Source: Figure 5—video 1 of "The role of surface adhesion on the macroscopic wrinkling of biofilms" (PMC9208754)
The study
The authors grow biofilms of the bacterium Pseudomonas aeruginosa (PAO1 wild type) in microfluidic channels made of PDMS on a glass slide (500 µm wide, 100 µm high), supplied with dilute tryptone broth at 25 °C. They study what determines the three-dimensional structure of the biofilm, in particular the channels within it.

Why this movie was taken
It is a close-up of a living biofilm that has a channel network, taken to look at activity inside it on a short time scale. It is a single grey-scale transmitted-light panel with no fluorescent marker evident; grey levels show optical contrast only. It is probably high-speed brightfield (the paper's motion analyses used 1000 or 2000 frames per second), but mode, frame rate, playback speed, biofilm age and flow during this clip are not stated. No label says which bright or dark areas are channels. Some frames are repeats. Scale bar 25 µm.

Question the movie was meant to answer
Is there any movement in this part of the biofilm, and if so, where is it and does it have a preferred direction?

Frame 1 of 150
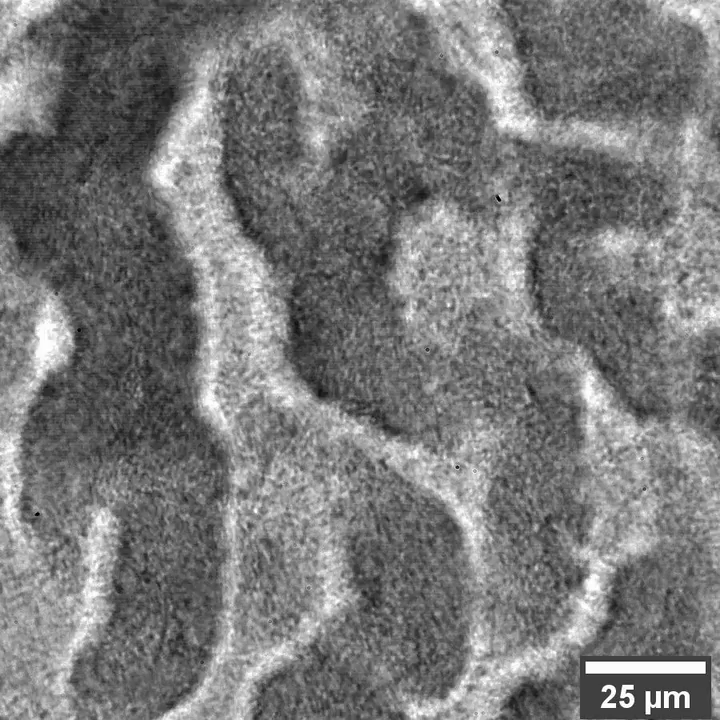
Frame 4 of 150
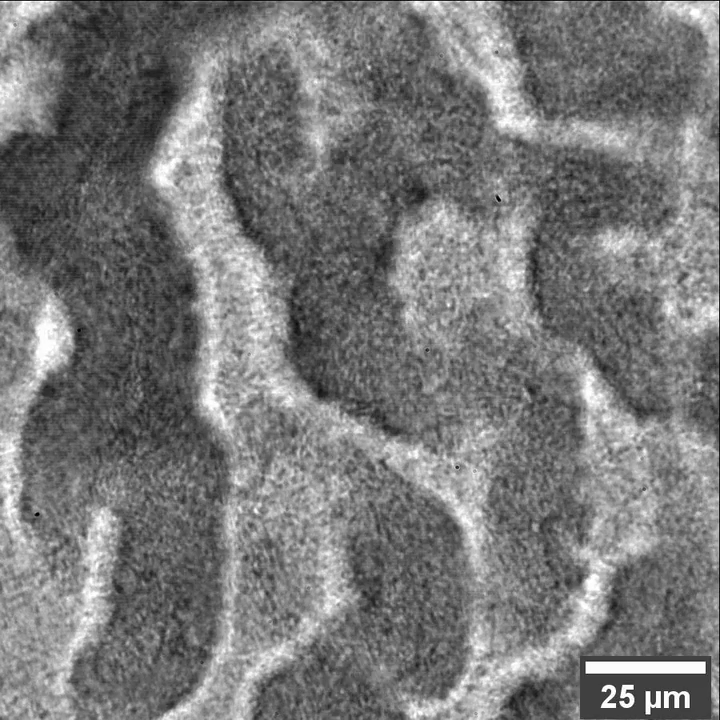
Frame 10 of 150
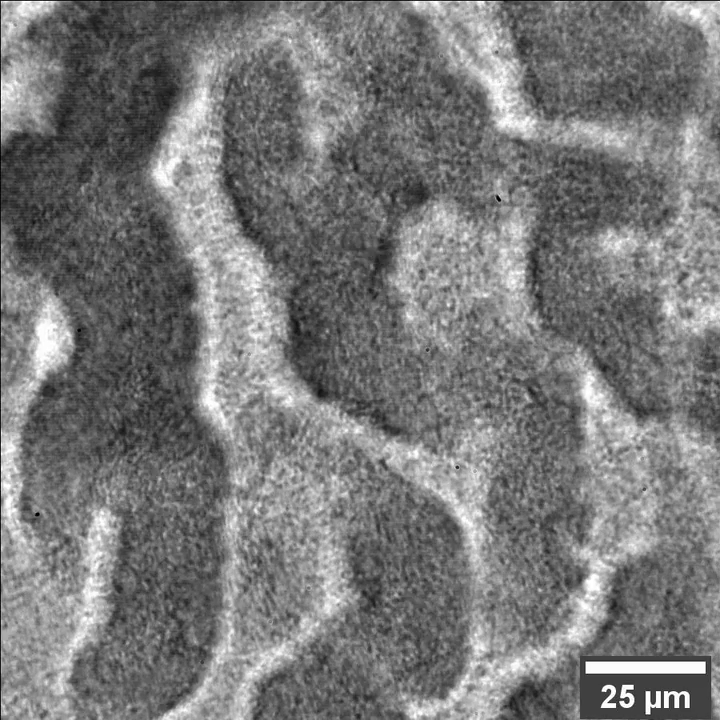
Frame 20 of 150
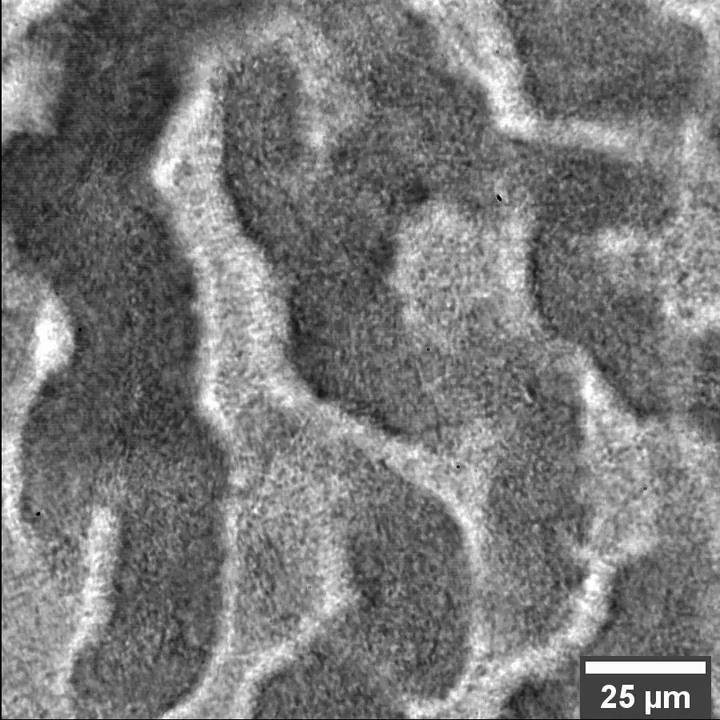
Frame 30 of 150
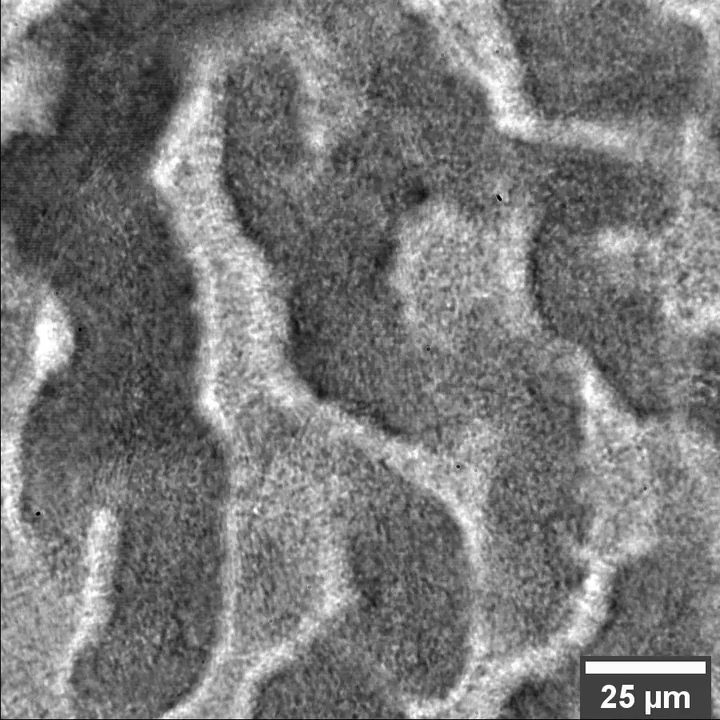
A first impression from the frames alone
Edge of the mobile zone does not coincide with the optical edge of the folds. Seen: grain turns over in about half of the view, in a connected network that keeps its borders all clip. Those borders often lie inside evenly dark domains, for example 3-15 µm away from the bright band, and equally dark strips are still. Established: matrix-bound P. aeruginosa cells are immobile and freed cells can move in cavities. Inference: the hollow or matrix-poor space is not simply the bright or dark part of the image. A rim of held cells, a depth overlap, or a matrix-density step that transmitted light does not show may separate the two. Mapping channels by brightness alone could then misplace their walls.

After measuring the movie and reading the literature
Swimming zone often stops short of bright edges
In one film of a folded bacterial biofilm, the zone of moving cells ends several micrometres away from about a third to a half of the visible bright edges, leaving still dark rims that may be the walls of the folds.

Two limits come first. No stain or focal series exists for this field, so what the still rim is made of is untested. And a simple prediction, a rim as thick as a fold wall everywhere, failed: only 47 of 339 edge segments have a gap of 8-16 µm.

The observation itself holds. In this movie of a folded Pseudomonas biofilm I mapped how fast local texture changes, after removing 25 repeated frames. A connected moving network covers about 37% of the view, keeps its borders throughout, and is not drift or compression. It prefers dark areas, yet a third to a half of the dark area is still. The cleanest case is the dark strip on the island side of the long band: it matches its moving neighbour in grey level (93 and 91), but fluctuates at 1.8 against 9.3 and stays 0.98 correlated to the end of the clip. It has strong texture, so movement would have shown.

The gap is common but not a rule. Of 339 five-micrometre pieces of bright edge, 172 lie 3-15 µm from motion (97-172 over five activity measures), 76 nearly touch its border, and 46 (up to 134) lie inside the moving zone. Over the whole view the optical and motion edges are no closer than shifted maps would be. No preferred direction appeared in 39 active windows.

My preferred reading, about 55%, is ordinary anatomy: folds have a matrix wall around an empty lumen, so swimmers kept in the lumen stop short of the fold outline, and sloping walls give a gradual, variable border. Mostly thin gaps and bright edges inside the moving zone count against it. They fit better with edges at different depths (27%) or with bright lines that are only refraction (8%). A lining of held living cells is possible and untested.

The source paper already plots the fact. Fig 5a at 81 h is by eye the same field, and its map, with a one-second lag, shows a still zone wider than the bright band. The passages read say activity lies exclusively inside channels and do not measure the gap. Figs 1-4, the Fig 4 supplement and the reporting form add no motion data. Ma and colleagues showed an immobile wall around swimming cells in PAO1 microcolonies. None of the three other movies has a testable border.

What is left as new is a count and a width in one field. The caution that brightness alone does not locate the moving zone is supported here; how channel walls lie relative to it is not shown.

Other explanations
1. Depth overlap/focus: bright edge and lumen edge lie at different heights. Fits the variable gap and also the edges inside the moving zone; may act together with the wall. Untested, about 27%.
2. Bright lines are refraction lines or creases with no fixed relation to the lumen. Fits the no-better-than-shifted result and the 46-134 of 339 inside segments. About 8%.
3. Held or jammed living cells lining the lumen without a separate matrix wall. Same pixels; untested. About 7%.
4. Artefact (compression, camera pattern, shot noise, repeats). Against: fivefold difference in temporal rms at equal grey level, no block pattern, repeats removed, same layout by eye in the published map with 1-s lag. About 3% for existence. Rim width does depend on the cut-off.
Rejected: low texture hiding motion; drift.

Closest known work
Nearest, opened: PMC9208754 (source): same field, activity map in Fig 5a, wall anatomy in Fig 2. Left over: only the count and width of the gap between optical edge and moving zone.
PMC2654510 (Ma 2009, opened by passages): PAO1 microcolonies with Psl matrix in an 'immobile bacterial wall' around a cavity with swimming cells. Same: swimmers inside, held wall outside. Differs: round microcolonies at dispersal, not buckled folds; in the passages read, no comparison of motion border with transmitted-light bands.
PMC10746223 (search result only): native dispersion leaving voids. Purevdorj-Gage 2005 and Kaplan 2010: cited by the source, not opened.

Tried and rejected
Compression blocks, drift, repeats, low texture and brightness-dependent noise as causes of the border: rejected. One constant rim of wall thickness all round: rejected (8-16 µm in only 47 of 339 segments; all-border median within shifted controls). Preferred direction: none found in 39 windows. Replication in other movies: not possible. Pixel registration to Fig 5a: not possible, figures not in the sandbox; compared by eye.

